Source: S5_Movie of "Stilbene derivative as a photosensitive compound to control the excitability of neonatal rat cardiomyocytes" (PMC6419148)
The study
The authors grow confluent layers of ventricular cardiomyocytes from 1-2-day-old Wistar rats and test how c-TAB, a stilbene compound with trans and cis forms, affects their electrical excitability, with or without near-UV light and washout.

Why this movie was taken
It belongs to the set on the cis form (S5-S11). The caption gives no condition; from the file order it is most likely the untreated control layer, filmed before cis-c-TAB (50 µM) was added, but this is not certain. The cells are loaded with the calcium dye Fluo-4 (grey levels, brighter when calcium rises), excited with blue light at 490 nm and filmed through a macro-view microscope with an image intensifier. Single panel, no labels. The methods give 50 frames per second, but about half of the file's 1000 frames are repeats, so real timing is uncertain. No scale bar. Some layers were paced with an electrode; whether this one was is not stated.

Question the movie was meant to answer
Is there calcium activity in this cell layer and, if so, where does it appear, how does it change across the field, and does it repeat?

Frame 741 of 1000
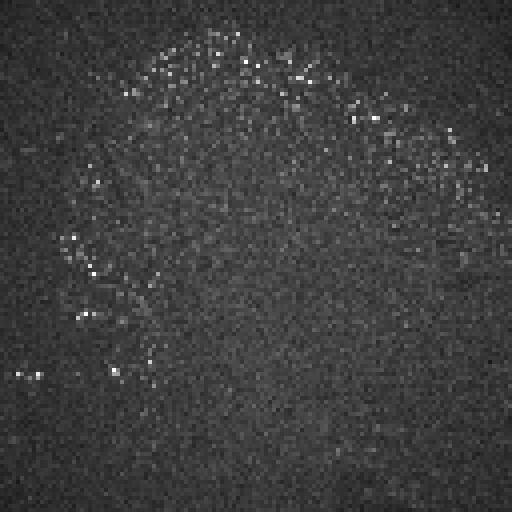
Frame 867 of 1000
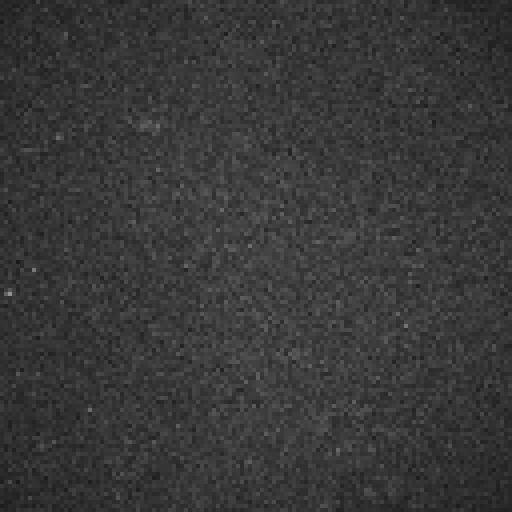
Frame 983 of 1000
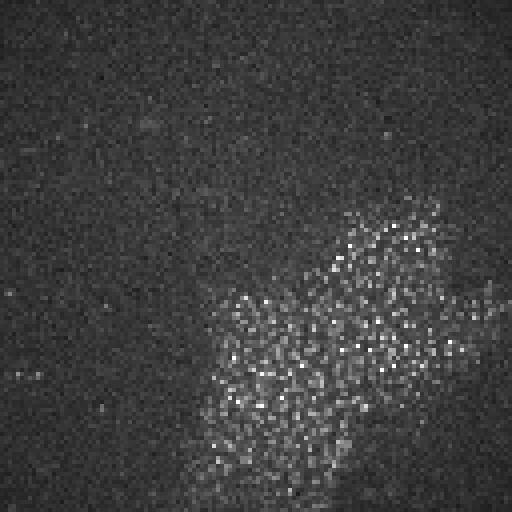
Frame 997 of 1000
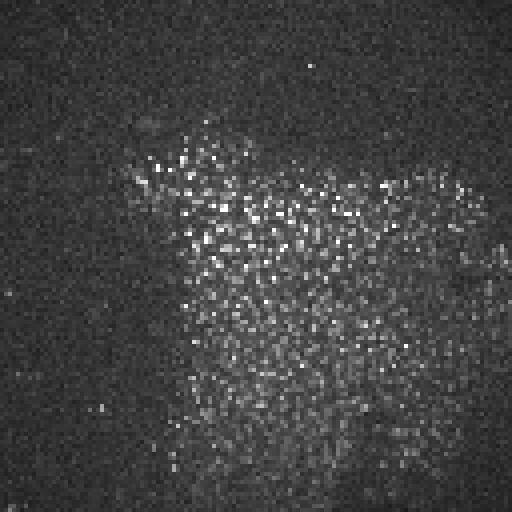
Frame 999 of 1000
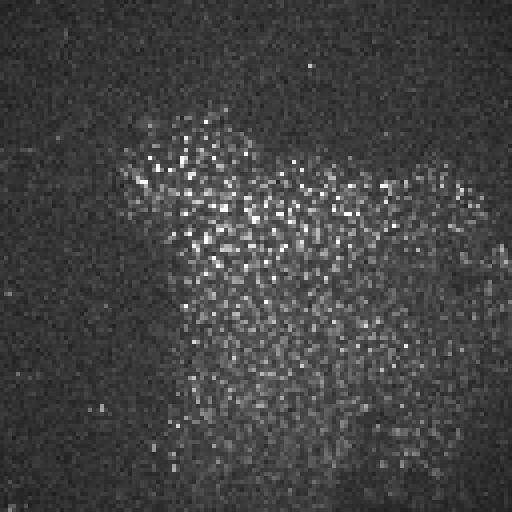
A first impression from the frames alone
A new interior focus fires almost together with an unusually early edge wave, suggesting a common cause. Seen: at frame 970 a compact patch of cells is active deep in otherwise quiet sheet while the usual edge wave has only just entered, with resting tissue between them. The earlier notes place the patch about 10 frames before the edge entry, and this entry comes about 300 frames after the last, against about 330 before. By frame 983 the two have merged. In earlier beats this tissue was reached only after the edge wave. Inference: two independent sources would fall within 10 frames of each other in only about 6% of cases (20 of about 330 frames), so they may be linked. One distant wave could reach both sites outside the field, the focus could drive the edge by a hidden path, or both could respond to a shared change. Known: ectopic foci in rested tissue need enough synchronised cells to overcome the current drain of their neighbours, so a patch that succeeds where all the other local firing failed is notable.

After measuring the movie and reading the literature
Two heart-cell pacemaker sites fire almost together
In one of four beats of an untreated sheet of newborn rat heart cells, a small cluster inside the sheet fired by itself just before the usual wave came in from the edge, and the two waves merged; nothing visible connects them, and one event cannot show whether they share a cause.

The cause cannot be settled here: one event, no stimulus or temperature log, and the movie ends during the beat.

What is seen is firm. The layer is an untreated control. In three of four beats a calcium wave from the lower margin reaches the interior tissue on the right after edge entry, 32-34 frames later in the two beats that could be timed. In the fourth, a few cells inside the sheet begin to brighten at about 947-951, form a patch by 957-963, and the edge wave enters by its usual route at 961. Over 30 settings the focus leads by 0-12 frames, mostly 2-6, and never follows. The fronts join at 974-976. The edge is early too: intervals run about 340, 330 and 300. The observation is confirmed.

Of the three proposed links, two disagree with the visible order. A distant wave should have lit the patch from a side; instead times rise outward from its centre and the right border lights at about 979. A wave from the patch to the edge should have left first; at edge entry it had covered only 4-8 pixels. Conduction that the dye does not show remains possible.

The third link, a change shared by the whole sheet, remains open. The reader's 6% assumed independent phases. If each edge wave restarts the focus, as is likely but not measured, near-coincidence occurs in 13-37% of escapes in a toy model. Tied to the intervals actually seen, this falls to 2-28%, and escape plus coincidence together to 0-9%. That counts against my own reading: resetting does not explain why a site silent for 330 frames twice fired after about 260, just as the edge also sped up. I put an ordinary fusion beat of two spontaneous sites at about 65% and a shared change at about 25%.

No second case was found in five other movies, though noise makes that weak. In S8, another control, two patches start within 0-6 frames in four of five beats, but near a margin where one outside wave could explain both; in the fifth they are 60 frames apart.

The passages and figures read in the source paper, including Figure 4, do not describe the event. The nearest opened paper, PMC4452796, already reports multiple spontaneous origins in such monolayers; PMC6062622 shows release timing aligned by a shared beat in rat trabeculae. What is left is one well-timed example of a familiar behaviour.

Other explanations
1. Shared slow change (warming, light, solution, calcium load) shortening both cycles: about 25%, raised after a check. For: edge intervals 340, 330, 300, and the focus early by its own record. Against: three intervals, one event; the only visible global change (490-520) was followed by an interval (beat 2 to 3) that was still 330. Untestable here; compatible with the fusion beat.
2. One distant wave lighting both sites from outside the field: about 3%. Against: outward activation from the patch centre, right border only at about 979. Not excluded: conduction the dye does not show.
3. Focus drives the edge by a hidden path: about 3%. Against: at 961 the patch wave had covered only 4-8 px and not reached the right border; conduction between the sites takes 32-34 frames in the other direction (2 of 2 beats measured). The reverse speed was not measured.
4. Edge drives focus: about 1%. Against: focus not later in any of 30 settings (0 of 30), resting tissue between.
5. Stimulus at the focus: about 2%. For: electrodes used in several experiments. Against: slow ramp from a few cells, none of the other 3 beats starts there. No log.
6. Imaging artefact: below 1%. Against: spreads, merges and decays like the edge transient.

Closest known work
NEAREST, opened in passages: PMC4452796. Neonatal rat monolayers with Fluo-4 mapping. Same: mostly ectopic activity from spatially restricted sites; 1.3 sites per dish on glass and 2.8 on PDMS in 30 s; one PDMS example has 3 sites and a 3.55 s interval. Left as new here: one timed example in which an interior site and an early margin wave start within 0-12 file frames and merge.
PMC6062622, opened in passages: rat trabeculae with isoproterenol and caffeine; diastolic calcium releases align in time after a shared beat and can trigger a propagated response. Differs: drug-provoked, neighbouring cells.
PMC5877903, opened in passages: simulated monolayers; pacemaker density and clustering set foci and cycle length. Differs: no single fusion event in the passages read.
Abstract openings only: PMC12900431 (phase resetting), PMC12666964 (parasystole with fusion beats), PMC13351706 and PMC3656860 (ectopic beats, release timing).

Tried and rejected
Faint front into the focus: none in kymographs along the edge-focus line and row 76. Earlier firing at the same pixels: none above 2.6 SD in the first two rest windows; in 790-950 only the event's own start (3.0-3.6 SD at 947-949). One local flicker about 15 px away at 237-275 did not spread. Brightness rise at 490-520 as a trigger: next edge interval still 330. Figure 4A match to S5: none by eye. Automatic patch counter: found the S5 event and five other hits (four in the left-hand group, one the joining fronts), over-counted noise elsewhere, dropped. My first claim that resetting makes coincidence expected: narrowed after conditioning on the real intervals.

